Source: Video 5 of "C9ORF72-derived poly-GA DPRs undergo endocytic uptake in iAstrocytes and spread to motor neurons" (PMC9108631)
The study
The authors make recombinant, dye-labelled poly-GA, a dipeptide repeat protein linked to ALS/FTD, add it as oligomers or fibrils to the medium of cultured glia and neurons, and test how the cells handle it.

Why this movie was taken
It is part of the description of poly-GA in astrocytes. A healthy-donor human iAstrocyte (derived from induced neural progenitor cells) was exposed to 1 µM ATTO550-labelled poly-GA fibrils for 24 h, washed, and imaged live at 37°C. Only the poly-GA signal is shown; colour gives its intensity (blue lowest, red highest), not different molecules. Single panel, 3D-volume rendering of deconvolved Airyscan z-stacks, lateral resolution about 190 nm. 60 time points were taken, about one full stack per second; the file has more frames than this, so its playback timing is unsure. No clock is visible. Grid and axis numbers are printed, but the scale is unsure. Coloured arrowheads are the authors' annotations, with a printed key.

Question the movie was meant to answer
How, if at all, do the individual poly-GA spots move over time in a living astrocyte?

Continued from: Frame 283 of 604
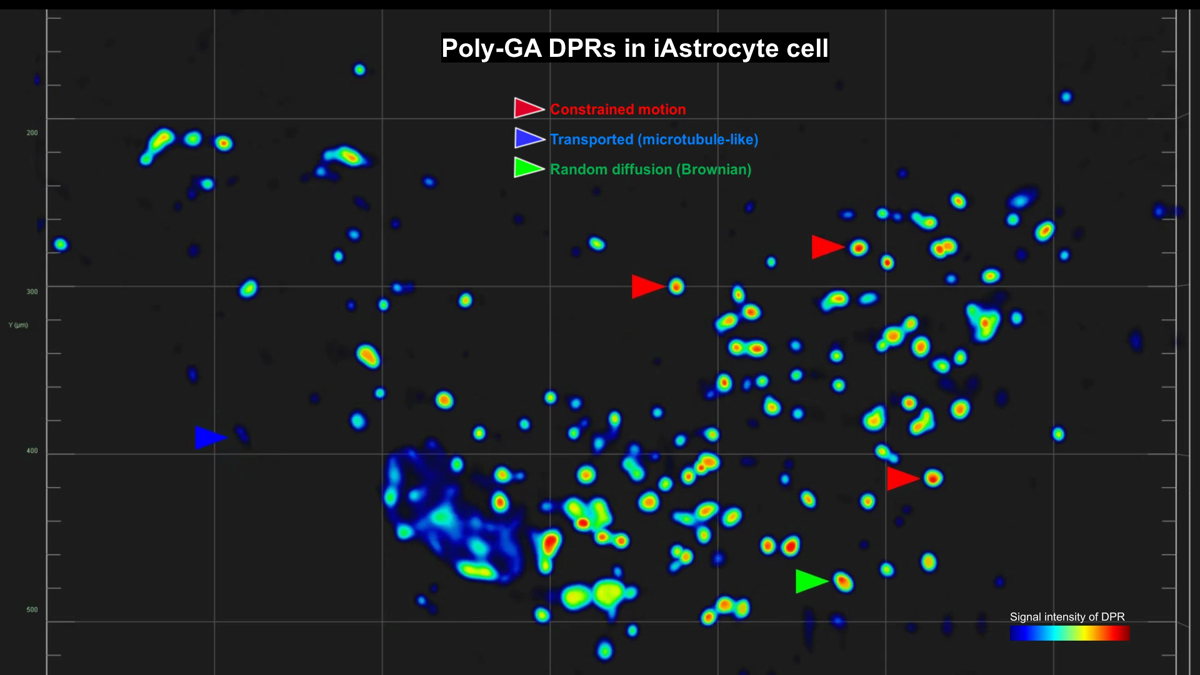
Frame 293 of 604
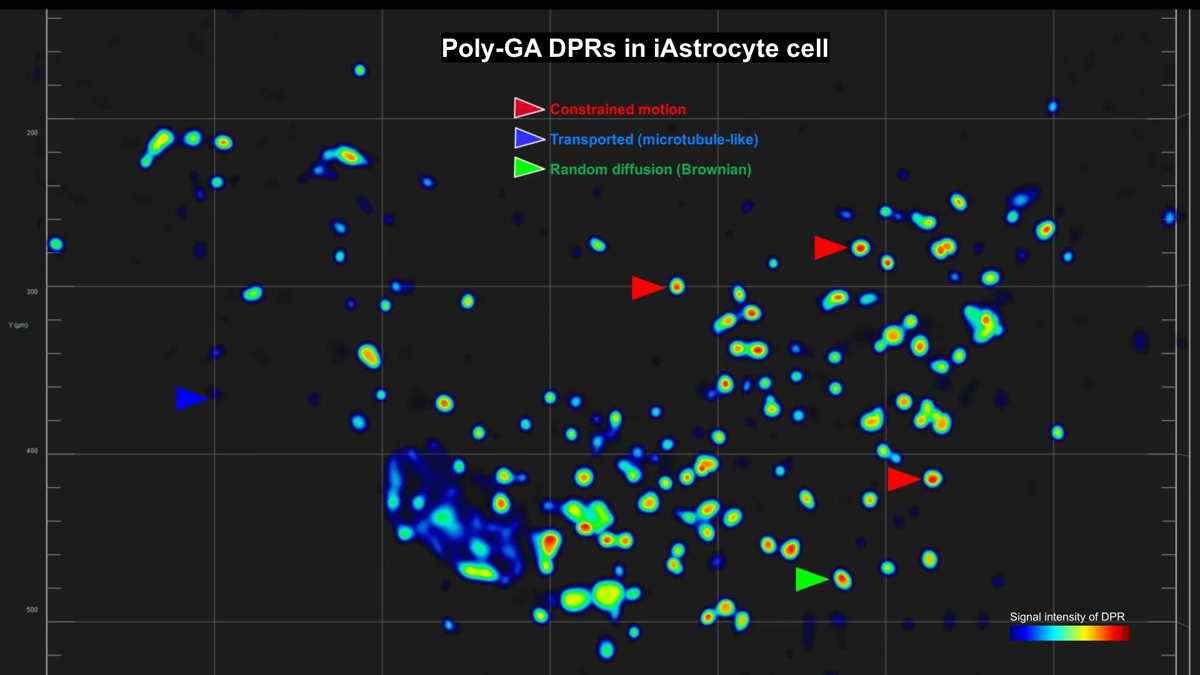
The astrocyte's outward traffic becomes uneven: the marked transported packet takes one long step and closes on its nearly stationary leader, then appears to stall while the leader moves ahead and bends onto a new heading. Alternating movement argues against local flow carrying both, and fits separately driven cargoes on a shared or neighbouring microtubule. The two nearly touch midway, however, so their identities could have swapped. The marked packet also dims, perhaps by moving in depth.

Beneath the oval body, a small bead takes two steps in the same direction, another possible motor run. A far peripheral packet edges outward, then jumps farther inward, so reversal is not limited to cargo marked as diffusing; opposing motors or a loose tether could cause it.

On that side, a bright packet crosses to an elongated neighbour that is separating into lobes, making a touching cluster without evidence of fusion. The diffusing and constrained packets barely shift. The later shared stillness is probably a repeated stack.

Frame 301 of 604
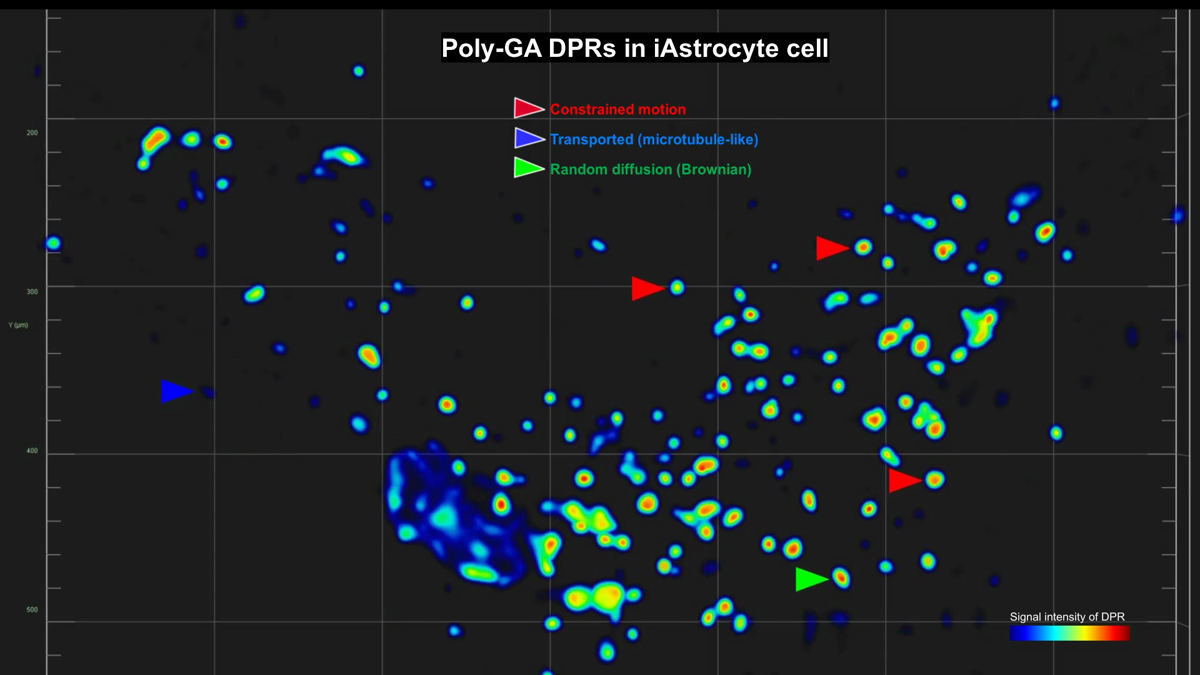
The astrocyte's marked transported packet no longer runs but hesitates: it appears to shift slightly back, then edges outward, for a small net displacement. A motor pause or opposing motors could explain this, though so faint a packet is hard to locate. The leader disappears from its last position while a similarly faint packet appears several widths inward; this could be a reversal, or a different packet entering the imaged depth, so their shared outward course is not assured.

The constrained three still move little, yet all dim. Several neighbours dim too while other packets brighten, so changing depth or sampling is likelier than sudden loss of poly-GA.

Beside the lower large deposits, a two-lobed group opens as its brighter part moves toward the oval body. In the main group, two small beads close until they touch, while the large irregular cluster spreads into arms. These are probably loosely held neighbours rearranging; fusion is not shown. The diffusing packet barely shifts.

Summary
Astrocytes take up extracellular protein by endocytosis and usually move it through endosomes to lysosomes, using motors for runs and tethers or crowding for rest. This astrocyte holds poly-GA in over a hundred packets, probably vesicles, with the largest deposits beside a faint oval body. That body is only six or seven packets across, so it is probably a large aggregate or compartment rather than the nucleus. Frames 1 to about 302 hold all 60 stacks, about five frames each; the file then replays them. My notes to frame 301 therefore cover the whole series, about one minute of cell time. Speeds in micrometres stay unsafe because the scale is unsure.

Most packets stayed put, shifting about a packet width with their neighbours; the oval body shifted more than the far side, so this is not stage drift alone. Small groups turned, opened and closed (frames 116–301). The lower large deposit shed and regained a bead (frames 25–47), lost one for good (about 89) and another by 228, ending two-lobed. A few packets ran, inward and outward. In the longest run (frames 211–301), one faint packet entered near the field edge, rounded the oval body, moved outward, then hesitated.

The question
The movie answers the question largely for this cell. Poly-GA packets move unequally. Of 95 packets followed through the whole series, about two thirds never strayed more than one packet width from their start once shared drift was removed, and seven went beyond two; the fastest packets are undercounted, because they are hardest to follow. The longest-running packet covered about 20 packet widths, at up to nearly three per second. An unmarked packet travelled about six widths toward the large irregular cluster in 15 successive updates without reversing (frames 141–219). Motor haulage is therefore likely, but microtubules and motors are unlabelled. In cultured mouse astrocytes, too, only 8% of dextran-labelled vesicles moved directionally over 30 s without stimulation (PMC3423045).

Random diffusion is the weakest class. One marked packet left the lower deposit and reversed repeatedly (frames 89–149). The other jittered more per second than the constrained three but stayed within about a packet width and ended near where it began, like caged cargo. One cell cannot give general proportions.

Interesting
1. Cargo switched between rest and run. The faint packet marked from about frame 160 had rested since frame 1, and the unmarked packet mostly rested until frame 141. Motors may engage, or tethers release, on a scale of tens of seconds, so "constrained" may be a state rather than a kind of packet. Confidence is moderate. Test: record for longer and measure how often each packet switches, with nocodazole as control.

2. The marked transported packets are faint, whereas the constrained ones are bright. Confidence that heavy loads hinder motors is low, because brighter unmarked packets also ran (frames 1–78, 141–219) and the authors chose the examples. In other cells, enlarging lysosomes slowed their diffusion but not their active transport (PMC3908945). Test: track all packets, relate load to motility, and co-label endosomes and lysosomes.

3. Packets may share or reuse tracks. Two faint packets took one outward course at changing relative speeds (frames 254–293), and a bead left the large irregular cluster back along the line of the earlier arrival (frames 234–244), then returned to it (by 293). Confidence is moderate for motor transport and low for a shared track, since identities could swap. Test: label microtubules, image faster, then inhibit dynein or kinesin.

4. Touching packets rotated, parted and rejoined (frames 116, 211–218, 228–244). They could be tethered vesicles or neighbours confined together, more than rigid aggregates. Confidence is moderate that many are separate, and low for tethering. Test: label vesicle membranes and use correlative electron microscopy; two dye-labelled poly-GA pools would reveal mixing by fusion.

